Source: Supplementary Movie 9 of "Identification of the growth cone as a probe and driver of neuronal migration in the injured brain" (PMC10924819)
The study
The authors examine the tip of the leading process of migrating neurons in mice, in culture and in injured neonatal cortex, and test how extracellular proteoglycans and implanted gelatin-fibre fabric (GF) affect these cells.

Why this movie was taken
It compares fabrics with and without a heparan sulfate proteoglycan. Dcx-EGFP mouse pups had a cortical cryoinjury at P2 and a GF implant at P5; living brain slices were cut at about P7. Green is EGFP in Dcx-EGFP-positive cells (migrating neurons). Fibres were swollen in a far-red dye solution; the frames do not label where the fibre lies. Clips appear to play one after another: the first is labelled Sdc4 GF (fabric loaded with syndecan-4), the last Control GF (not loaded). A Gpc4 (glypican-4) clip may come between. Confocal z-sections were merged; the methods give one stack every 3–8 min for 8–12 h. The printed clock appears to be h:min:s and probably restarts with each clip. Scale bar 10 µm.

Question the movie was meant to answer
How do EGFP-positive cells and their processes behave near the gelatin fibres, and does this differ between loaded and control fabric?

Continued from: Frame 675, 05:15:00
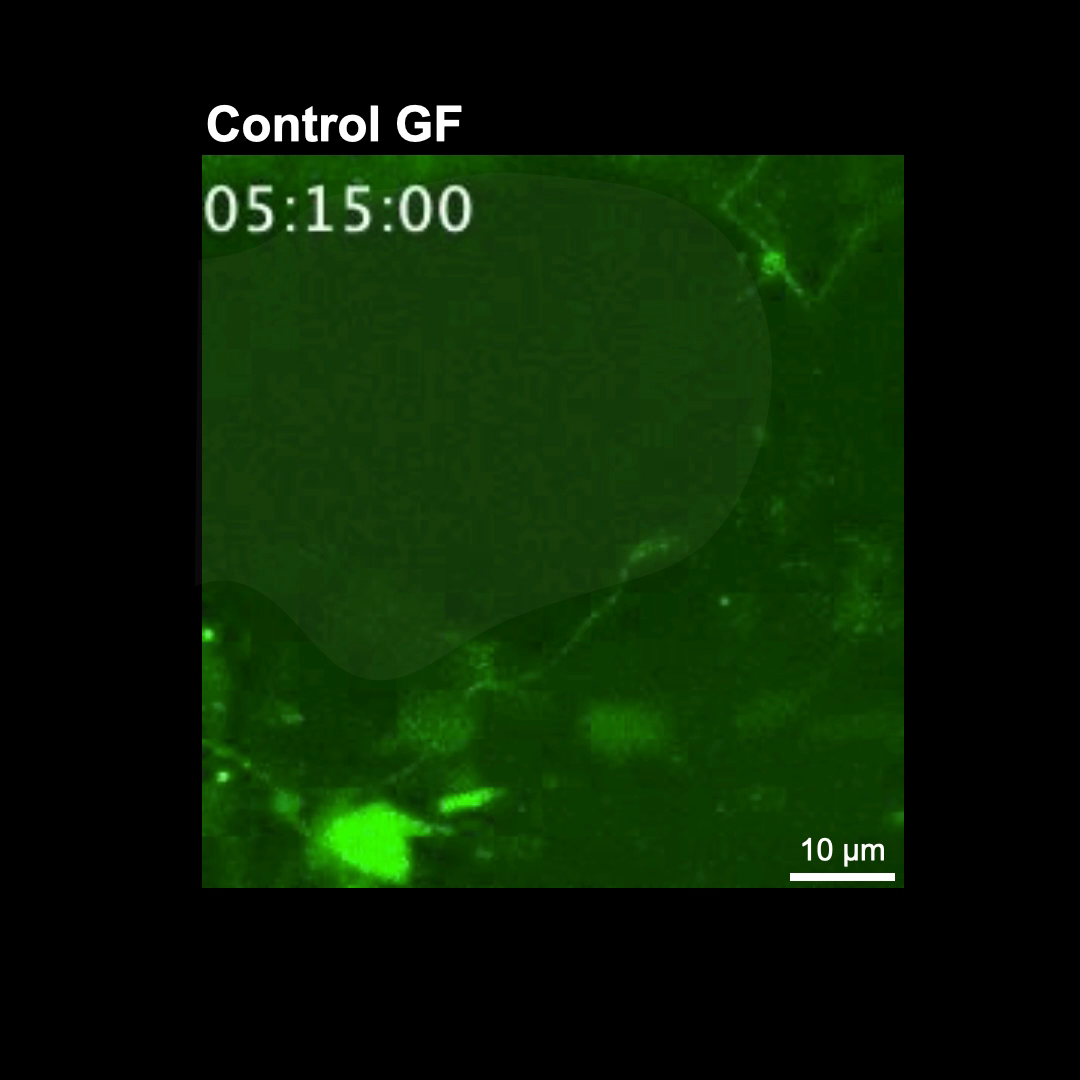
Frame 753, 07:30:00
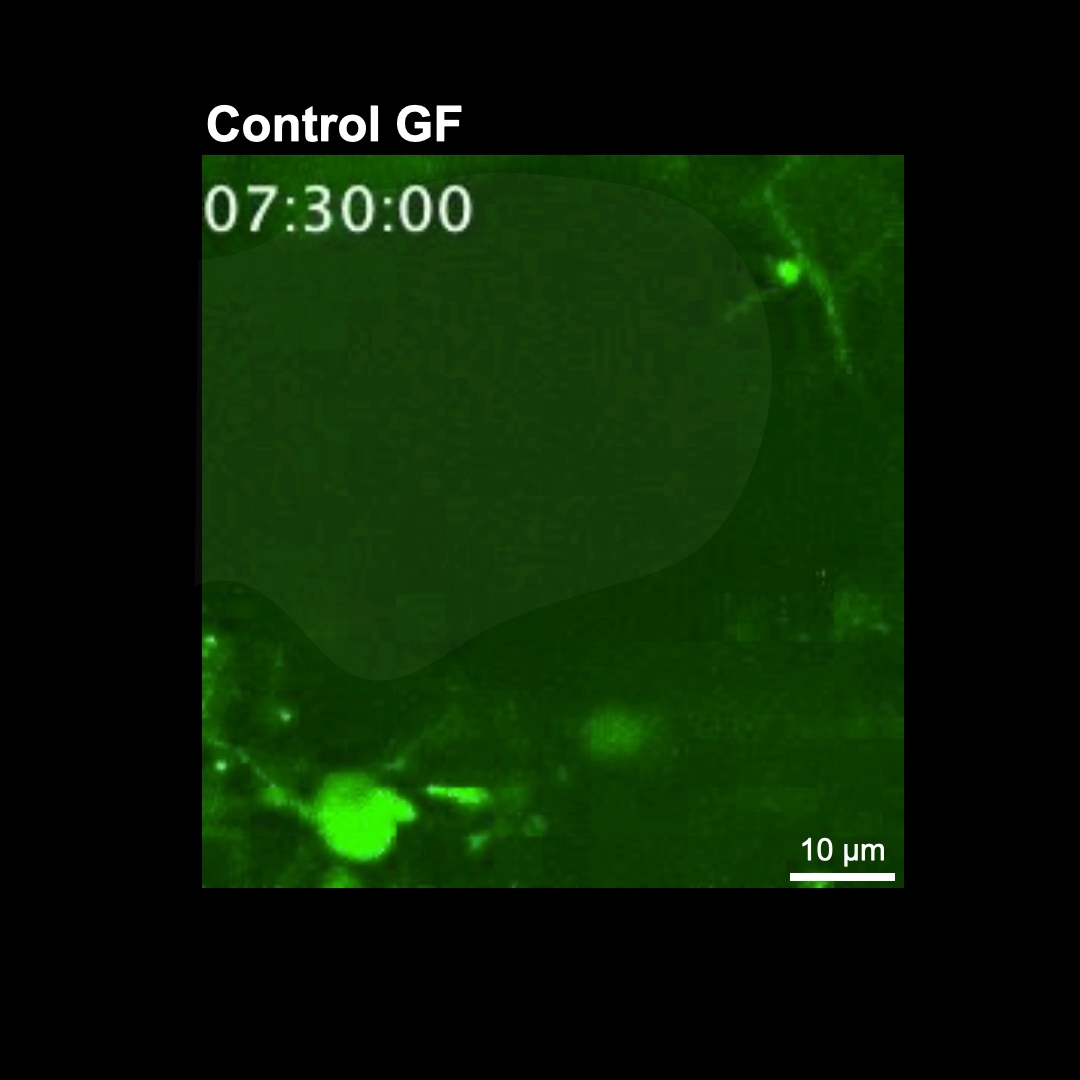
The first process beside the control fibre disappears without a simple end-to-end withdrawal, and the broad one is drawn in. The first process is continuous at 05:37, but a gap opens mid-shaft by about 05:52 while the distal part holds its place, becomes beaded and is all but gone by 07:07. Either the shaft thinned and broke, perhaps as microtubules were lost under tension, or the middle left the imaged depth; some tissue specks also fade. The dim body left at the base of the broad process tapers, becomes more compact, and after 06:15 moves about 4 µm away from the fibre and onto the bright soma as the proximal stump shortens. It may be a collapsing growth cone or a small soma reversing; either would fit poor grip on unloaded gelatin, but one site cannot show that.

The bright soma absorbs its probe into a blunt lobe; the dimmer dome above it is probably the arriving body.

The process across the fibre resumes growth, extending roughly 9 µm past the V-shaped junction, mostly along the fibre's side. A thin side branch from near its bright swelling becomes clearer and lies about 5–6 µm over the shaded fibre at the end, so unloaded gelatin is not wholly avoided.

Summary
Dcx-EGFP neurons migrate by extending a leading process, whose growth cone explores and grips the surroundings; actomyosin and microtubule motors then move the soma. That machinery is known from other work; the movie shows only the shapes and movements. In the syndecan-4 clip, one neuron lengthens its process to nearly 100 µm by 04:50, with its tip over the presumed fibre, then pauses by 05:00; its soma does not clearly follow. In the glypican-4 clip, a process reaches the presumed fibre by 02:02, its soma follows clearly between 04:05 and 05:02, and by 06:32 the soma lies mostly over the fibre with its process bent across to the far margin. A neighbour repeatedly extends and withdraws a process without moving. Beside control fabric, two structures explore the gelatin. A thin process has its tip over the fibre by 01:07, gains little by 04:37, loses ground by 05:07 and is all but gone by 07:07. A broad, dim, growth-cone-like fan spreads over the fibre from about 01:45, recedes after 04:15, and leaves a dim body that moves onto the bright soma by 07:30. Another process across the fibre grows mostly along its side, with a short branch over the fibre.

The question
The movie answers this partly. Neurons approach fabric with or without loaded proteoglycan, and early tip speeds are similar, near or above 20 µm/h. The difference is in persistence: processes stay extended over the fibre to the end of the syndecan-4 (05:00:00) and glypican-4 (06:32:00) clips, whereas both main control protrusions are lost by 07:30:00, though each lasted hours first. Only the glypican-4 neuron clearly advances its soma. This fits better grip or less inhibition on heparan sulfate surfaces. However, each condition has only one or two informative cells, clip lengths differ, and tissue drift and focus loss intrude. The fibre is shown by a fixed shading that does not follow the tissue, so contact and a general effect remain unproven.

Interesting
1. Process growth can be uncoupled from soma movement: the syndecan-4 neuron extends nearly 100 µm while its soma stays put, and the glypican-4 neighbour only probes. Tip adhesion may need to pass a force threshold before the soma is pulled. The observation is fairly secure, the cause speculative. Traction-force imaging with myosin II inhibition would test it.

2. The glypican-4 neuron leaves a frayed tuft and fine looping strands where its process bends (06:32). Microtubules may have invaded a new branch while the old growth cone was dismantled. I am moderately confident of the re-steering, less so of the mechanism. Imaging labelled actin and microtubule plus-ends (EB3) would test it.

3. On control fabric a broad fan spreads about 12 µm over the gelatin for over two hours and then recedes, while the thin process beside it later develops a mid-shaft gap as its distal part holds place. Spreading without lasting hold could mean adhesion that never matures, and local breakage may precede tip withdrawal. The fan's rise and fall are fairly secure; its owner and the breakage are not, because focus could explain much. Deeper stacks with a membrane marker and an adhesion reporter such as labelled paxillin would test it.

